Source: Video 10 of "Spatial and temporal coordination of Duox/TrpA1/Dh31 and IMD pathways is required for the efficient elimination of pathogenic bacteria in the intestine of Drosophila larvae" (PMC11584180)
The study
The authors feed third-instar (L3) Drosophila larvae fluorescent bacteria mixed with yeast, follow where the bacteria go in the gut, and test host genes, including the gut hormone Dh31, known from earlier work to act on gut muscle in adult flies.

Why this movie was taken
It is a check on the Dh31 mutant (Dh31[KG09001]) used in the feeding tests. An L3 mutant larva was fed for 1 h on a mixture without bacteria; its gut was then dissected, placed in Schneider medium and filmed live. Video 9 is the companion with Ecc bacteria; the frames alone do not tell the two apart, so the identification rests on the file name. One panel, ordinary colour image of the whole dissected gut on a dark speckled background; no fluorescent marker is mentioned. No clock, scale bar or labels are visible; frame interval and duration are not stated. The file has 4516 frames.

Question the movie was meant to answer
Does the isolated gut of a Dh31 mutant larva fed without bacteria show any muscle movement, and if so, of what kind and where?

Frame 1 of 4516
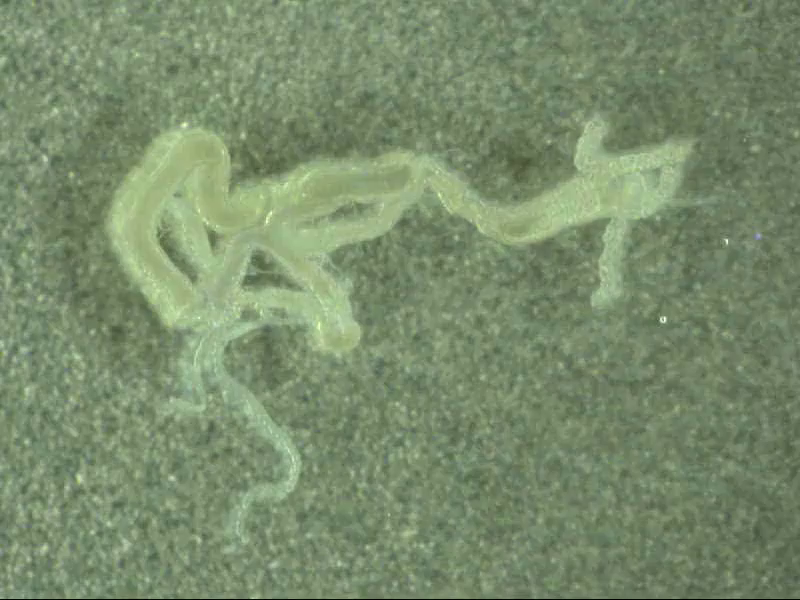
The isolated larval gut is a muscular tube that mixes and moves food without the body around it. Blind sacs, the gastric caeca, splay from its anterior end, and the fine thread beyond them is probably oesophagus. Behind them, the anterior midgut runs to a bend, narrows, and joins the looped, food-filled middle and posterior midgut. That narrow, bent stretch is probably the midgut junction, described elsewhere as a valve-like region (PMC2933646). The thin, pale tubes trailing from the loops are probably Malpighian tubules and perhaps hindgut, though their overlap hides the connections.

Circular and longitudinal visceral muscles wrap the midgut epithelium; shortening of the former narrows the tube, and of the latter shortens it. Dh31 from enteroendocrine cells stimulates this muscle in adults, and in larvae this same strong hypomorphic allele greatly reduces contractions at the junction (PMC2933646). Dissection has cut the gut off from the brain, so active movement must come from the muscle itself or from signals remaining in the tissue.

The gut looks intact, with yellowish material, probably food, filling much of the looped midgut and a pocket at the bend. One frame cannot distinguish contraction from resting shape; that requires local changes in width or length, distinct from whole-gut drift.

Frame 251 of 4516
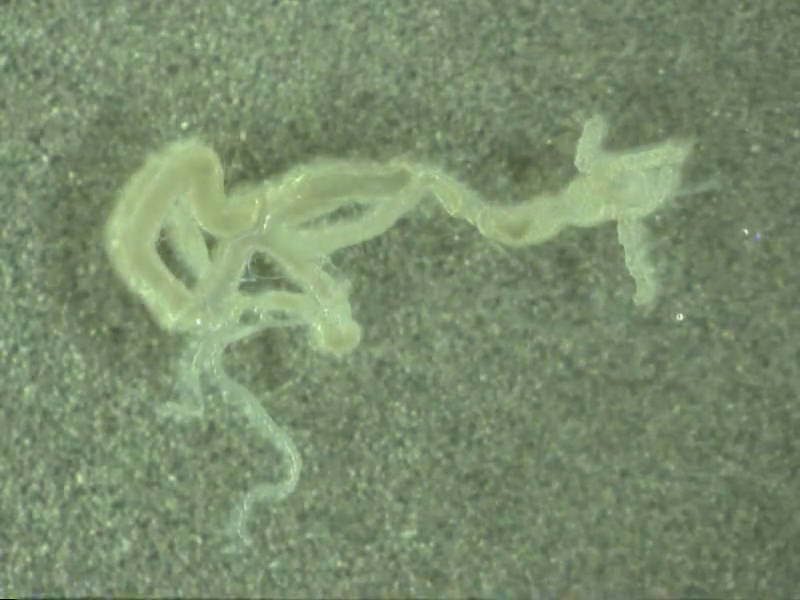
The anterior midgut is peristaltic: waves of narrowing start just behind the caeca and travel posteriorly to the bend, so this mutant gut generates propagated contractions without the brain or a bacterial meal. About eight waves pass, one roughly every 30 frames, and each crosses this stretch in about 20 frames. The notched outline at any moment is a travelling ring of circular contraction between wider stretches. Food collects in a compact pocket at the bend and is not seen to leave it.

The far, food-filled midgut loop lies nearly still, then twitches at the very end: its upper turn dips abruptly, its lower end swings outward and the loop bows more tightly. Such a sudden change, confined to this loop, suggests longitudinal muscle shortening rather than fluid flow, though tilting could add to it.

The free caecum swings anteriorly. Nearby debris moves the same way, so either muscle at its base pulls it and stirs the fluid, or flow moves both.

Two segments are therefore active with Dh31 disrupted. Muscle-intrinsic activity or other local signals probably drive them, although residual Dh31 cannot be excluded.

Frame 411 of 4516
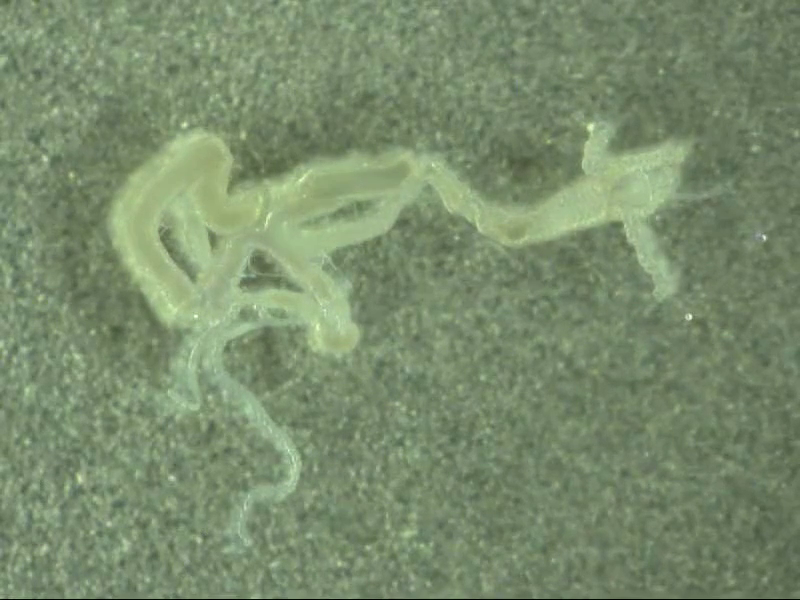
Contraction waves keep running from the caeca to the bend, about four in this interval, so the anterior activity is rhythmic rather than one sustained squeeze. As some waves reach the bend they squeeze the food pocket, and food slips back anteriorly as a streak behind the contraction before gathering again; this happens early and once more at the end. Food meeting a closed, narrow junction would be forced backward like this, so the waves mix it instead of moving it on.

The far loop relaxes from its twitch within a few images. Its upper turn rises again and its lower end returns, although the space inside the loop ends smaller than before. An abrupt onset followed by slower recovery is what a brief muscle contraction would produce.

The free caecum swings posteriorly and then anteriorly again, over a longer time than a single wave, and nearby debris follows it. Muscle near the caeca may be moving the anterior end, but the fluid could contribute.

The Dh31 mutant gut thus shows propagating anterior motility and a posterior twitch, without visible transport past the bend.

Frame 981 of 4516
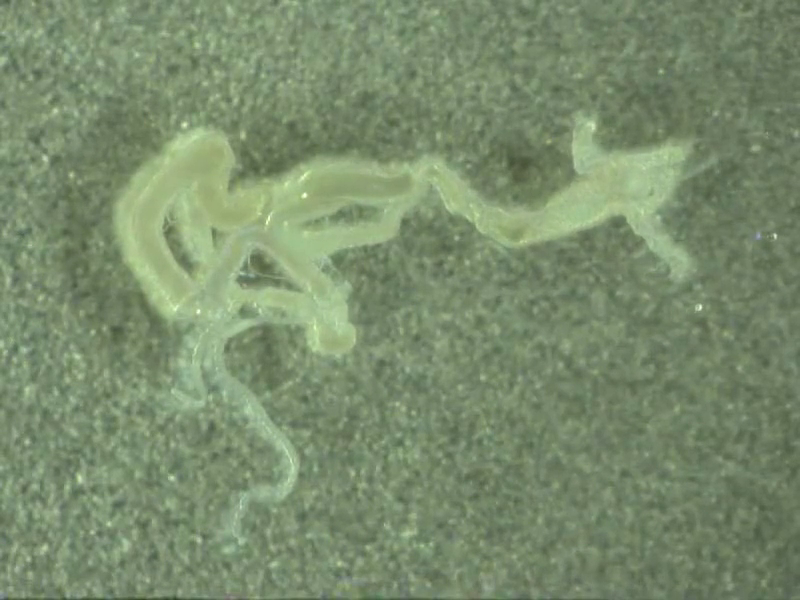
The anterior midgut muscle sends about fourteen more waves toward the bend, interrupted by a clear pause near 505–620 in which the wall is smooth and even. The first wave after the pause shows the process plainly: a notch forms behind the caeca, moves along the tube in successive images and ends as a waist beside the food pocket. The rhythm therefore comes in bouts, probably set by the muscle itself or by remaining local signals. Food flows back from the bend with only some waves, and none visibly crosses the junction.

The far loop twitches again near 860. Its upper turn dips, its lower end swings outward, and it recovers within about 40 frames, much as in its first twitch. The nearest food-filled limb arches abruptly around then, which could be its own longitudinal contraction or a pull from its neighbours.

By the end the free caecum has swung far anteriorly while the opposite one leans posteriorly. Unequal longitudinal shortening could twist the anterior end this way, though debris drifts with the free caecum. The loops stay full.

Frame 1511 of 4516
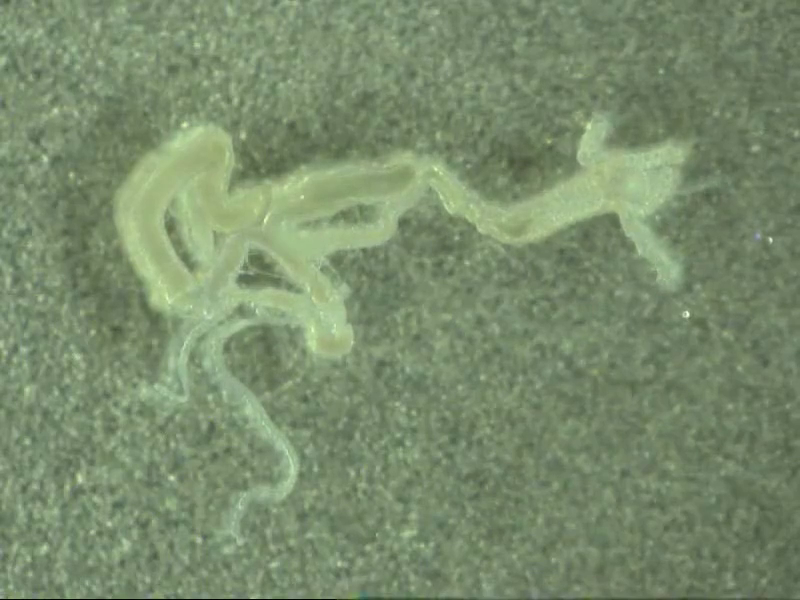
The anterior midgut muscle continues its waves after a short pause at the start, about fifteen in all, with no sign of fading. More of them now squeeze the bend itself, and food streaks back anteriorly several times before regathering. Repeated squeezing against a junction that does not visibly open favours mixing over transport.

The far loop moves twice. Near 1090 the change is weak, and near 1410 it is a full twitch: the upper turn dips, the lower end swings outward, and the loop recovers within a few images. The thin tubes shift at the same moment and the shorter one ends farther outward. The anterior waves continue through both, which suggests that the two segments are timed separately.

The nearest food-filled limb gradually flattens from its arch, probably as longitudinal tone eases, and stays full.

Late in the interval the caeca reverse their earlier twist, the free one swinging posteriorly while the opposite one leans anteriorly. Debris drifts posteriorly too, so flow may contribute. This mutant gut shows propagated anterior waves and posterior twitches, but no visible transport past the bend.

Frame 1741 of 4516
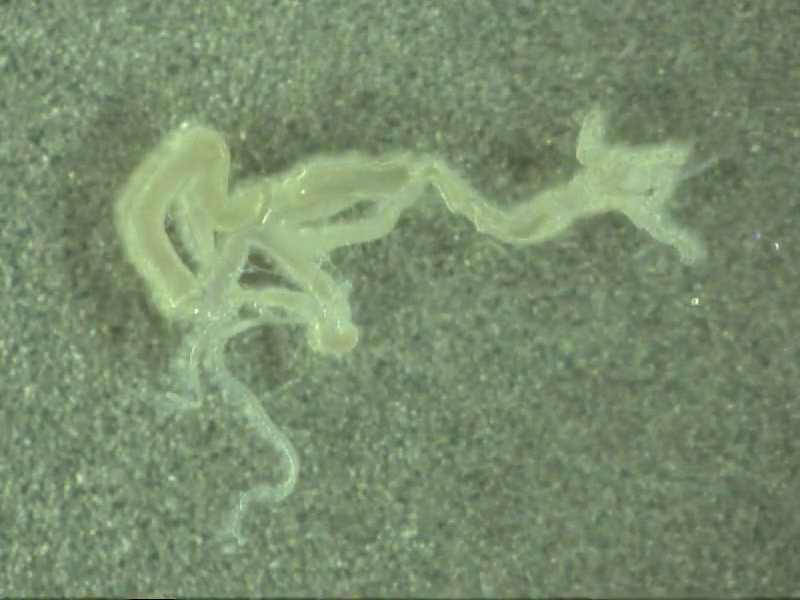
The anterior midgut waves weaken, stop and then restart. The first few fade before reaching the bend and move no food there; the wall is then nearly quiet near 1620–1670, and stronger waves resume behind the caeca. The last one squeezes the bend, and the food pocket lengthens anteriorly as a dark streak. A wave must apparently reach the pocket to displace the food, and when it does the food goes backward rather than through the junction. Weaker circular contractions probably propagate less far, as if coupling along the muscle varied.

The nearest food-filled limb arches abruptly near 1600 and again near 1700, having been flat before. Longitudinal muscle in the limb could contract in bursts, although a pull from the junction is also possible. The limb stays full.

The far loop makes no twitch in this interval, so its activity is intermittent.

The free caecum swings back and forth and ends well anterior, with debris following. Its swings do not match single waves closely, so it is a poor report of circular muscle state.

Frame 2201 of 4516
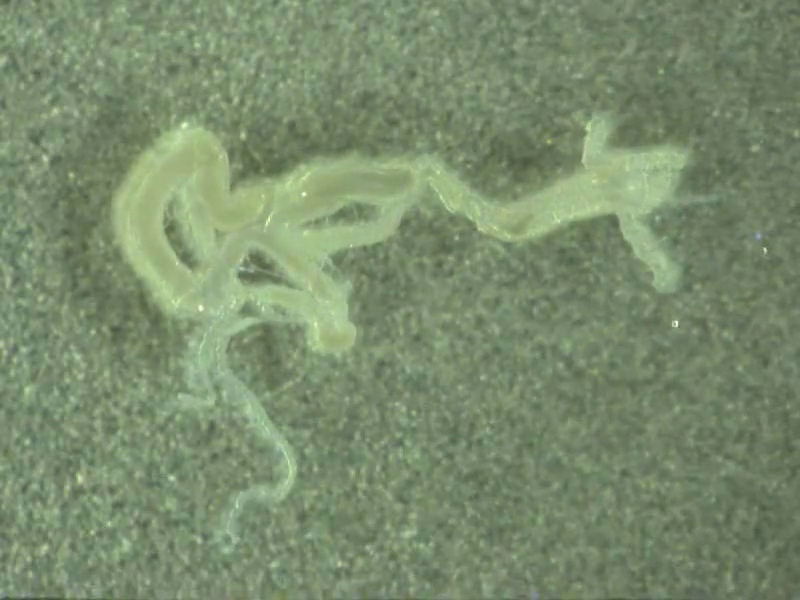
The anterior midgut is in its most effective mixing bout so far. About thirteen waves run from the caeca to the bend, and for most of the interval nearly every one squeezes the food pocket and drives a dark streak of food back up the tube. The backflow then eases. The tube is broad between waves at the last frame, but that is one phase of the rhythm rather than a lasting relaxation.

The far loop twitches near 1760, soon after the bout begins, with its lower end moving outward. Near 2080 it makes a different movement: it straightens abruptly, the space inside it narrows and its lower end shifts inward, before it reopens wider. Shortening along opposite sides of the loop could give these opposite shapes, though a pull from the segment behind could also produce the second.

The free caecum ends more posteriorly after several swings, and debris still moves with it. The nearest food-filled limb flattens slightly.

Neither the limb nor the loop empties and no food is seen to cross the junction, so vigorous anterior peristalsis here still means mixing rather than visible transport.

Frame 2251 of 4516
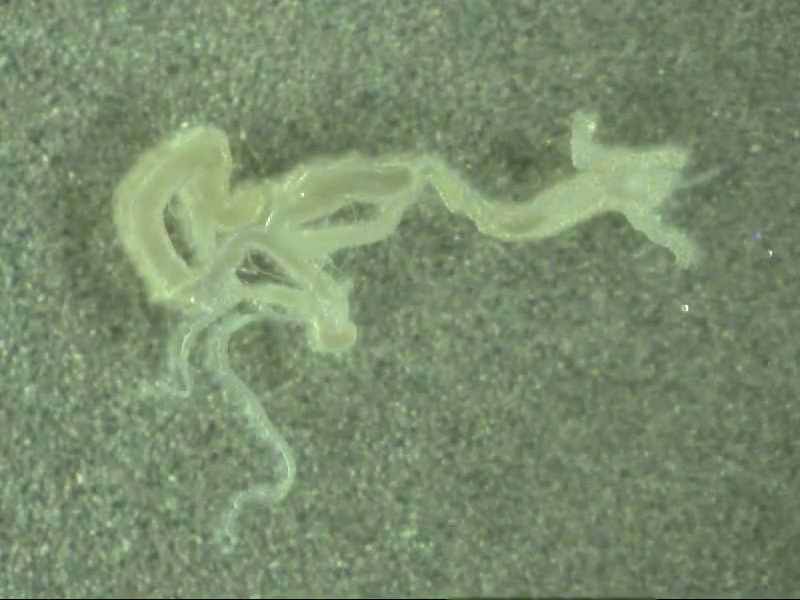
The far midgut loop twitches at once, showing that this posterior segment can contract again soon after an earlier event. Between successive images its upper turn dips and its lower end swings outward; the loop then lengthens again over the next few images while the shorter thin tube stays outward. The fast start and slower recovery fit a brief longitudinal contraction, and glare on the loop during the twitch suggests that it also tilts slightly.

In the anterior midgut one wave passes from behind the caeca toward the bend, narrowing first one stretch and then the next, and a second is starting as the interval closes. The notches are therefore the wave itself, not segments failing to shorten together. Food at the bend becomes longer and fainter as the wave reaches it, but does not pass on.

The free caecum swings anteriorly and the probable oesophagus turns away from it, as if the anterior end rotates. Debris follows, so flow may contribute. The nearest food-filled limb hardly changes and stays full.

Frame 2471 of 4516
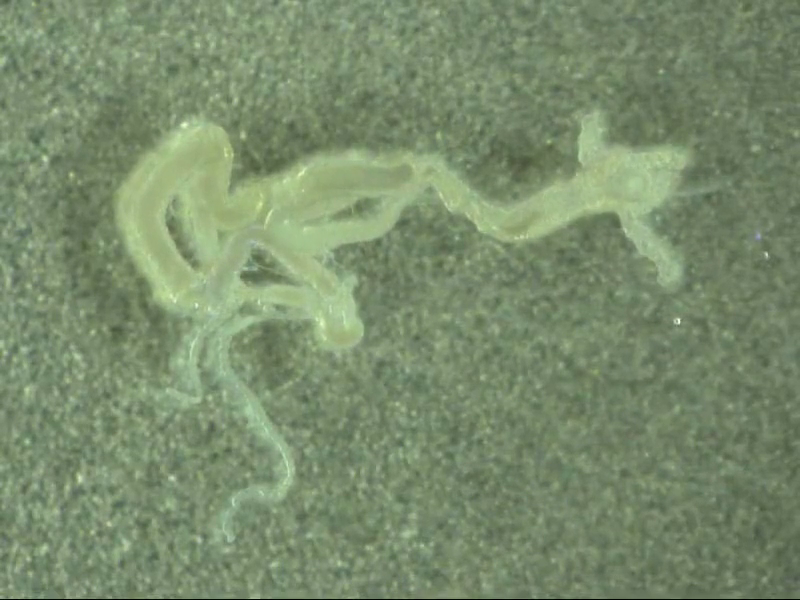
The anterior midgut muscle sends about five more waves, pauses near 2350–2395, then restarts. Before the pause the waves hardly disturb the food pocket; afterwards they squeeze the bend again and food streaks back anteriorly twice. The strength of a wave at the bend, more than its presence near the caeca, seems to decide whether food is mixed.

The nearest food-filled limb arches abruptly near 2450, its upper wall rising strongly within about two images, and then settles partly back. Its neighbour loses its sharp corner at about the same time. A burst of longitudinal contraction in the limb is likely, although movement of the junction beside it could also pull on it. The limb stays full.

The far loop makes no twitch and only slowly regains its resting curve.

The free caecum swings posteriorly twice with an anterior return between, and debris follows both swings. These swings are slower than the waves, so caecal movement and the squeezing of the tube are probably separate actions. By the end the opposite caecum leans anteriorly and the probable proventriculus shows more clearly, consistent with rotation.

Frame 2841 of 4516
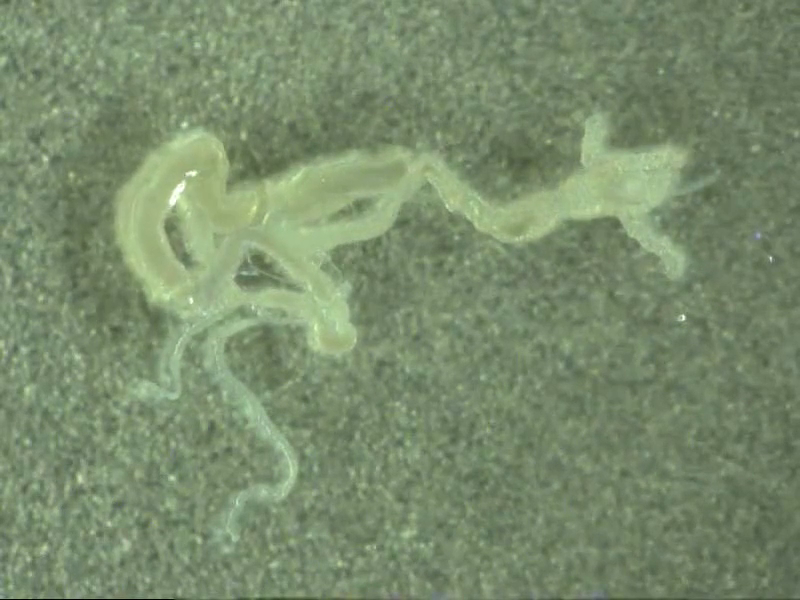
The anterior midgut rhythm is steady through this interval: about twelve waves travel from the caeca to the bend, one every 30 frames or so, without a pause. Almost every wave squeezes the food pocket and sends a short streak of food back toward the caeca, after which it regathers. The waist seen just anterior to the pocket at the end is a wave about to reach it.

The nearest food-filled limb arches abruptly near 2600 and then flattens slowly, so this segment also acts in bursts, with a quick rise and slow decline that suit active longitudinal shortening.

The far loop stays quiet until about 2830, then twitches: its upper turn dips, its lower end and the shorter thin tube swing outward, and it is still bowed at the last frame. Glare on its wall suggests that it tilts as it shortens. The anterior waves continue throughout.

The free caecum makes small swings with debris following. Neither the limb nor the loop empties, so this bacteria-free Dh31 mutant gut is vigorously motile without visible transport beyond the bend.

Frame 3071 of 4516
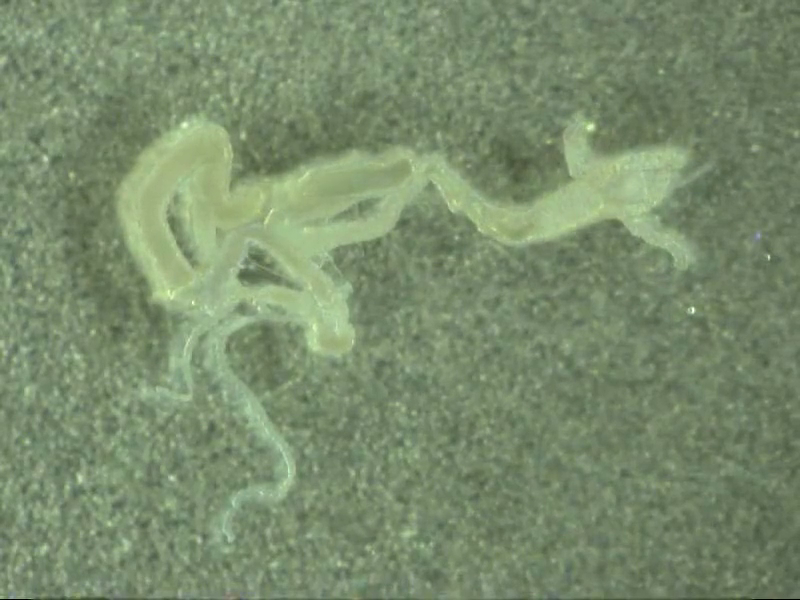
The anterior midgut sends about seven more waves to the bend and then widens in a marked relaxation. During the waves a waist moves down to the food pocket, and food slips back a little several times. At the end the tube behind the caeca is broad and smooth all the way to its base, as if circular muscle had let go between waves over a longer stretch than usual. Food remains at the bend throughout.

The final relaxation goes with the largest swing of the caeca, the free one moving anteriorly and the opposite one bending posteriorly. A release of muscle near their bases could rotate the anterior end, though debris moves with the free caecum.

The far loop relaxes from its twitch within about two images: its upper turn rises, the glare disappears and the space inside it narrows as the loop lengthens. It then shifts only slowly, the outer wall moving inward by small steps. This return shows that the bowing was a brief contraction and not a new resting shape. The loop stays full, and no wave crosses it.

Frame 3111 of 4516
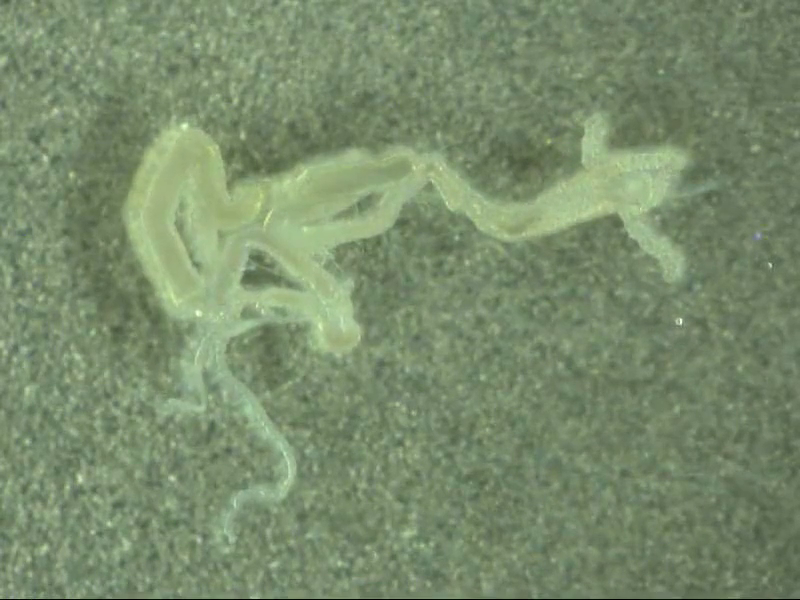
The far midgut loop straightens abruptly at the end of this interval. After lying almost still, it drops its upper turn between successive images, its lower end shifts inward and the space inside nearly closes. The bases of the thin tubes gather with it while the long tube's far end stays put. This resembles the straightening near 2080 and opposes the outward, bowing twitches. Shortening along the outer side of the loop could cause it, or the next segment may pull on its lower end; a local jump this fast does not suggest fluid flow. The nearest food-filled limb arches slightly at the same step, so the contraction may include it, or the loop may tug on it.

The anterior midgut ends its relaxation as a new wave forms behind the caeca and moves to the bend, where food begins to spread along the tube. The free caecum returns posteriorly and the opposite one leans anteriorly, reversing the earlier rotation; debris follows.

Both regions are active at once in this Dh31 mutant, and neither moves food past the segment that holds it.

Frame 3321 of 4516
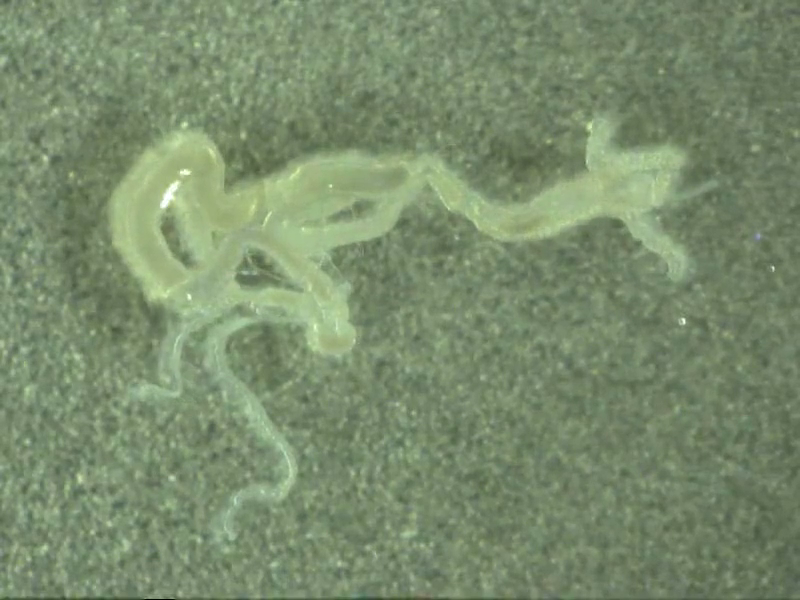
The far, food-filled midgut loop recovers from its straightening within about 30 frames and then twitches the other way at the end. On recovery its upper turn rises and the space inside reopens, wider than before. At the last step the upper turn dips again, the lower end and shorter thin tube swing outward and the loop bows, while the long tube's far end stays put. The same segment therefore makes two kinds of brief movement, inward-straightening and outward-bowing, each starting fast and recovering more slowly. Longitudinal muscle on different sides of the loop is a likely cause, with tilting, shown by glare on the wall, as a secondary effect.

The anterior midgut sends about seven waves to the bend, with one broad, relaxed phase midway during which the caeca rotate as they did before. Several waves squeeze the pocket and food streaks back anteriorly before gathering.

The nearest food-filled limb arches in two steps, near 3180 and 3270, and only partly flattens, probably through its own longitudinal muscle. No segment empties.

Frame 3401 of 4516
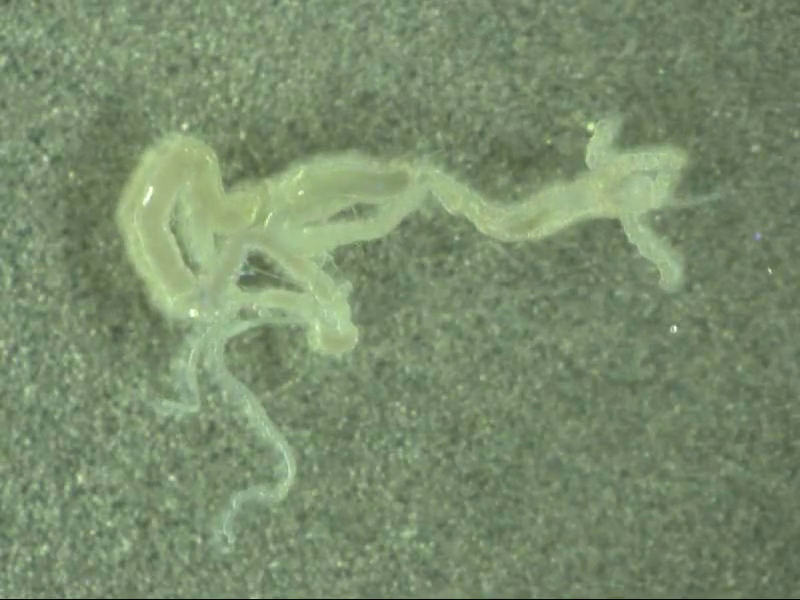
The far, food-filled midgut loop relaxes and then contracts again after only a short rest. Its upper turn rises over about 30 frames and the space inside the loop narrows as it lengthens; it then holds a resting shape until about 3390, when the upper turn dips sharply once more. This time the upper part of the loop pulls inward while the outer part of its lower limb hardly moves, and the thin tubes gather. The bow was thus a passing contraction, not a posture held across the interval. Longitudinal muscle near the upper turn is probably shortening, although the exact side cannot be told from one viewing angle. Glare changes place with the loop's shape, so some tilting accompanies it.

The anterior midgut sends about three waves to the bend. Each squeezes the food pocket, food slips back anteriorly and then regathers. The free caecum drifts back and forth more slowly, with debris following.

The two regions keep very different timing, which supports separate local pacemakers. The loop remains full, and no food crosses the junction.

